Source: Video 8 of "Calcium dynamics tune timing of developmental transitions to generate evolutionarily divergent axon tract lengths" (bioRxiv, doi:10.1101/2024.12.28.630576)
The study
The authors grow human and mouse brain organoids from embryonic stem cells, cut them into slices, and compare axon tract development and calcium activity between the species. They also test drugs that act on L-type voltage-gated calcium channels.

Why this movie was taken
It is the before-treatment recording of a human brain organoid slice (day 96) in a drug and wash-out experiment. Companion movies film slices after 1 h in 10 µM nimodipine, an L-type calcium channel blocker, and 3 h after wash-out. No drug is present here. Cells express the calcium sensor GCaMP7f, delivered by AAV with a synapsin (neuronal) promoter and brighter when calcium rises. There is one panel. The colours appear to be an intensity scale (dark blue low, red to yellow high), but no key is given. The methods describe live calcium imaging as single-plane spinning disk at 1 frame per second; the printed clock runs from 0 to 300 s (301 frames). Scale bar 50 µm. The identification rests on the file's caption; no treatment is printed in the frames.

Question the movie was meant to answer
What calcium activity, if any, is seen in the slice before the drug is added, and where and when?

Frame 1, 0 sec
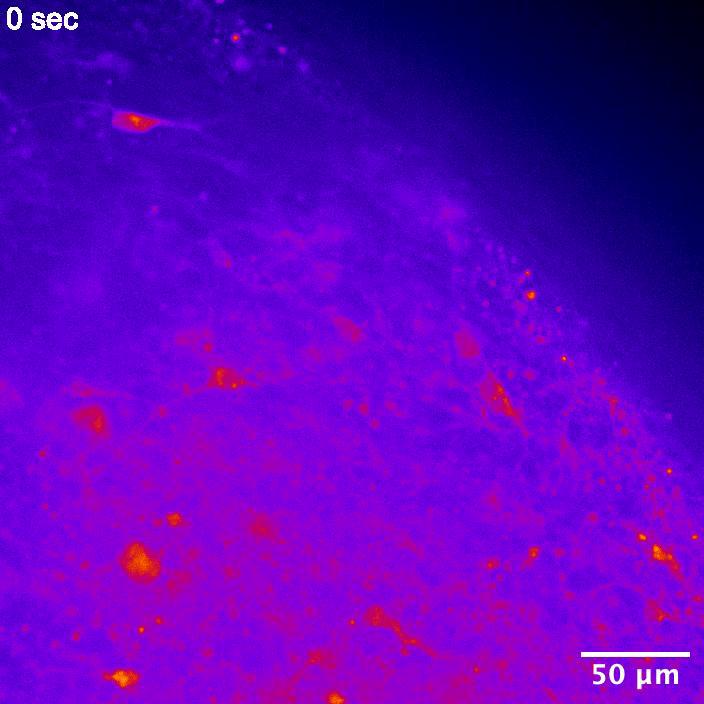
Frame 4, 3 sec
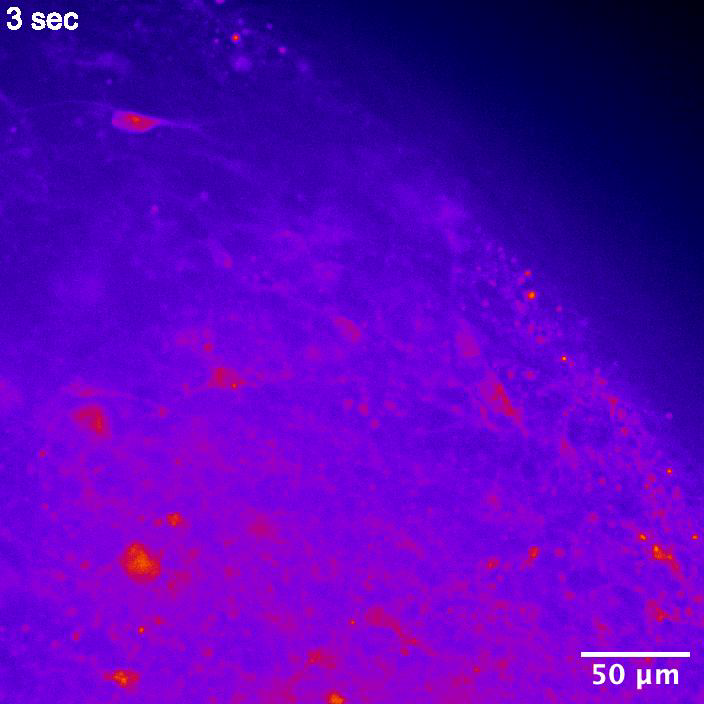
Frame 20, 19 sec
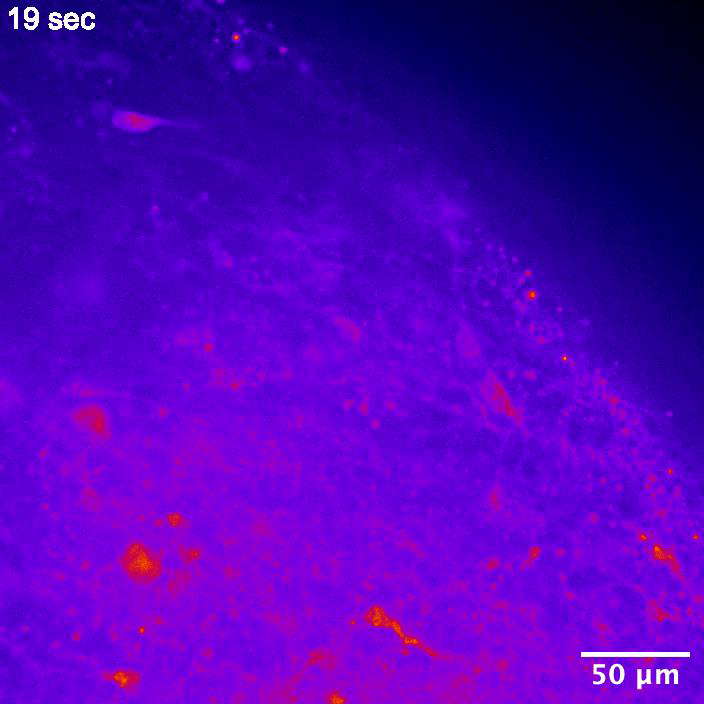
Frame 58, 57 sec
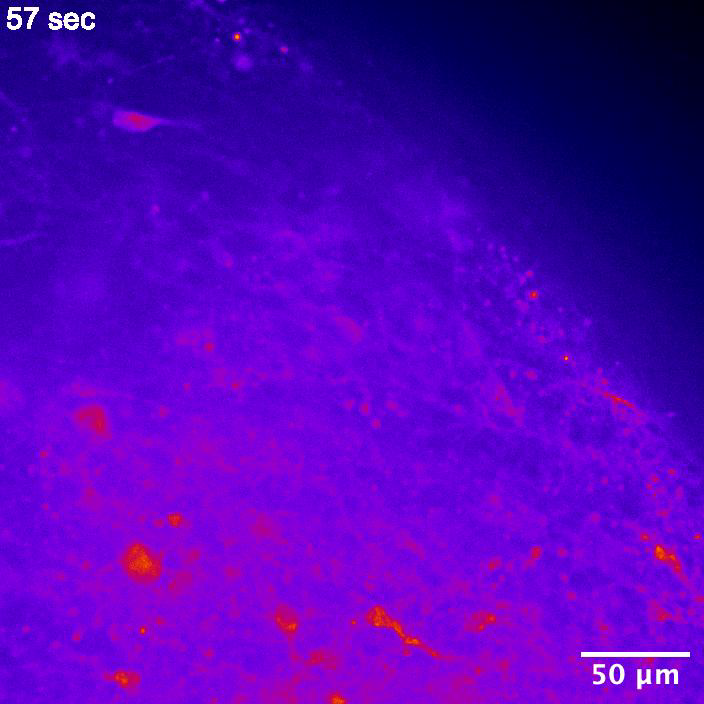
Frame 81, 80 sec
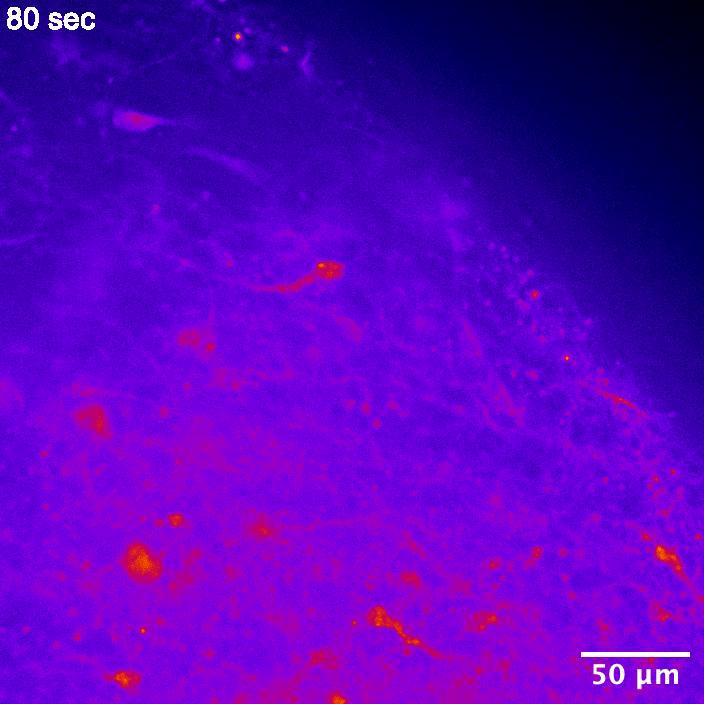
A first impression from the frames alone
Activity builds up over the first two to three minutes of a drug-free recording. Frames: few cells are active in the first minute, whereas from about 100-150 s many somata and neurites are raised at once; in the notes' tracking 8 of 24 sites fired in the first 30 s and 19-23 per 30 s from 150 s. Several late joiners (the curved-process neuron at 61 s, the mid-slice soma at 105 s, the soma below the curved-process neuron at 127 s) start abruptly at full size, which focus drift alone does not easily give. Inference: the imaging light or the move to the stage may excite or warm the neurons, or the network may be in a slow up-phase. If light drives it, this 'baseline' is not a resting state, and the comparison with nimodipine depends on identical exposure history.

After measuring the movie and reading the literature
Organoid slice activity builds up during drug-free film
In one five-minute drug-free film of a human brain organoid slice, calcium flashes rise from 9 active sites in the first half-minute to about 40 after 90 seconds; most of this is real activity rather than focus drift, but one film cannot say whether handling, the imaging light or chance caused it.

The cause proposed by the first reader cannot be tested here: no light-dose series, dark gap, settling period or repeat of the slice exists, and the closest comparisons do not support it. The observation itself holds, in one movie.

In this drug-free film of a day-96 human organoid slice, a detector blind to cell identity counts 13 and 14 calcium rises in the first two half-minutes, then 34, 55 and 57, and 52-71 after that. Active sites go from 9 to about 40 of 94. Of the 94 sites, 79 fire faster after two minutes than in the first, and 7 slower. Only 27 events fall in the first minute, where shuffled timing predicts about 94. The rise is over by about two minutes and a plateau follows.

Focus drift contributes but is unlikely to be the main cause. The plane creeps, neurites come into view, and late sites gain contrast. Yet 133 sites visible at the start that keep their contrast still rise about threefold. Large late events start within about a second, at the size of later ones. The washout movie loses as much structure without a comparable rise. The strongest events rise only about twofold, and sites active from the start barely change. What is seen is therefore recruitment of quiet sites, with no spatial wave.

None of the five other movies repeats it. Washout is busy from its first half-minute with a modest late rise; nimodipine is silent; three day-69 axon-tract movies are flat or falling. That argues against light as a general driver. The fast dimming at the start is larger in the silent nimodipine slice, so it shows at most when strong light began. Settling after handling and a chance quiet spell are about equally likely; both are inference. Some cells were already falling from a raised level at the first frame, which suits a spontaneous fluctuation.

The paper does not report or plot the build-up. Extended Data Fig 5a marks cells active at any time in five minutes, and the passages found give no time course, settling time or light dose. The nearest paper I opened reports hours-long unsettling of human neuronal networks after medium exchange.

The practical point is modest: in this slice, the first minute holds about a quarter of the later activity. That is far smaller than the difference from the nimodipine movie, silent for four minutes, so the block is not undermined. Comparing recovery rates is less safe, because fields, lengths and display ranges differ.

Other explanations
1. Chance slow fluctuation or end of a quiet spell (about 35%). For: seen in 1 of 6 movies; some cells are bright and falling at t=0 (11 falling blobs versus 1-4 at 15-45 s; 16 of 94 sites fall by >2 levels), so activity preceded the film. Against: no return to quiet in the next 200 s.
2. Imaging light drives it (about 17%). For: whole-field dimming at the start (7%) suggests strong light began near t=0. Against: the nimodipine slice dims more (13%) with no activity, so dimming is not evidence of activation; no several-fold rise in washout or in 3 of 3 axon-tract movies; short blue light added no spikes in a published test, though under synaptic blockers; laser power and earlier exposure unreported.
3. Focus drift as the main cause (about 8%). For: correlation falls to 0.70, late-site contrast rises, neurites appear. Against: threefold rise at 133 in-focus sites, 1-s onsets, washout. Drift as a partial contributor is likely.
4. Display scaling, bleaching, splicing (2%). None found; bleaching would lower counts.

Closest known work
Nearest opened: PMC13731081 (passages). Same: handling (medium exchange) transiently changes activity of human iPSC-derived networks, and the paper says this is documented and allowed for in recording protocols. Differs: electrode arrays, hours, medium exchange known to occur. Left as new: only a minutes-scale instance in one organoid calcium movie, cause unknown.
PMC6751372 (opened, passages): blue light raises activity-regulated genes without opsins; hours of light; no added spiking during short light, under synaptic blockers.
PMC6946540 (opened, passages): blue-light gene induction arises from culture medium; hours of exposure.
PMC7642238 (opened, passages): standard BrainPhys becomes toxic under hours of violet/blue light.
PMC7702014 (not opened; abstract from search): temperature and pH transients can alter recorded slice activity.
Ten searches of titles and abstracts found no report of this build-up at the start of organoid calcium imaging; that is weak evidence of absence.

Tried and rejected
Thresholds 6-20: the rise persists but is only about twofold for the largest events. Fixed sites from the first 30 s, with and without a contrast requirement: persists. Spatial wave: none. Slice-wide bursts after 90 s: population counts near random, Fano 1.2; independence of the onsets themselves was not tested directly. Strong synchronous burst before the film, then depression: weakly supported only, 16 of 94 sites falling. Bleaching-scaled axon movies: no build-up. The detector cannot score the first and last 3 s. Its first run failed on memory and was redone at half resolution.

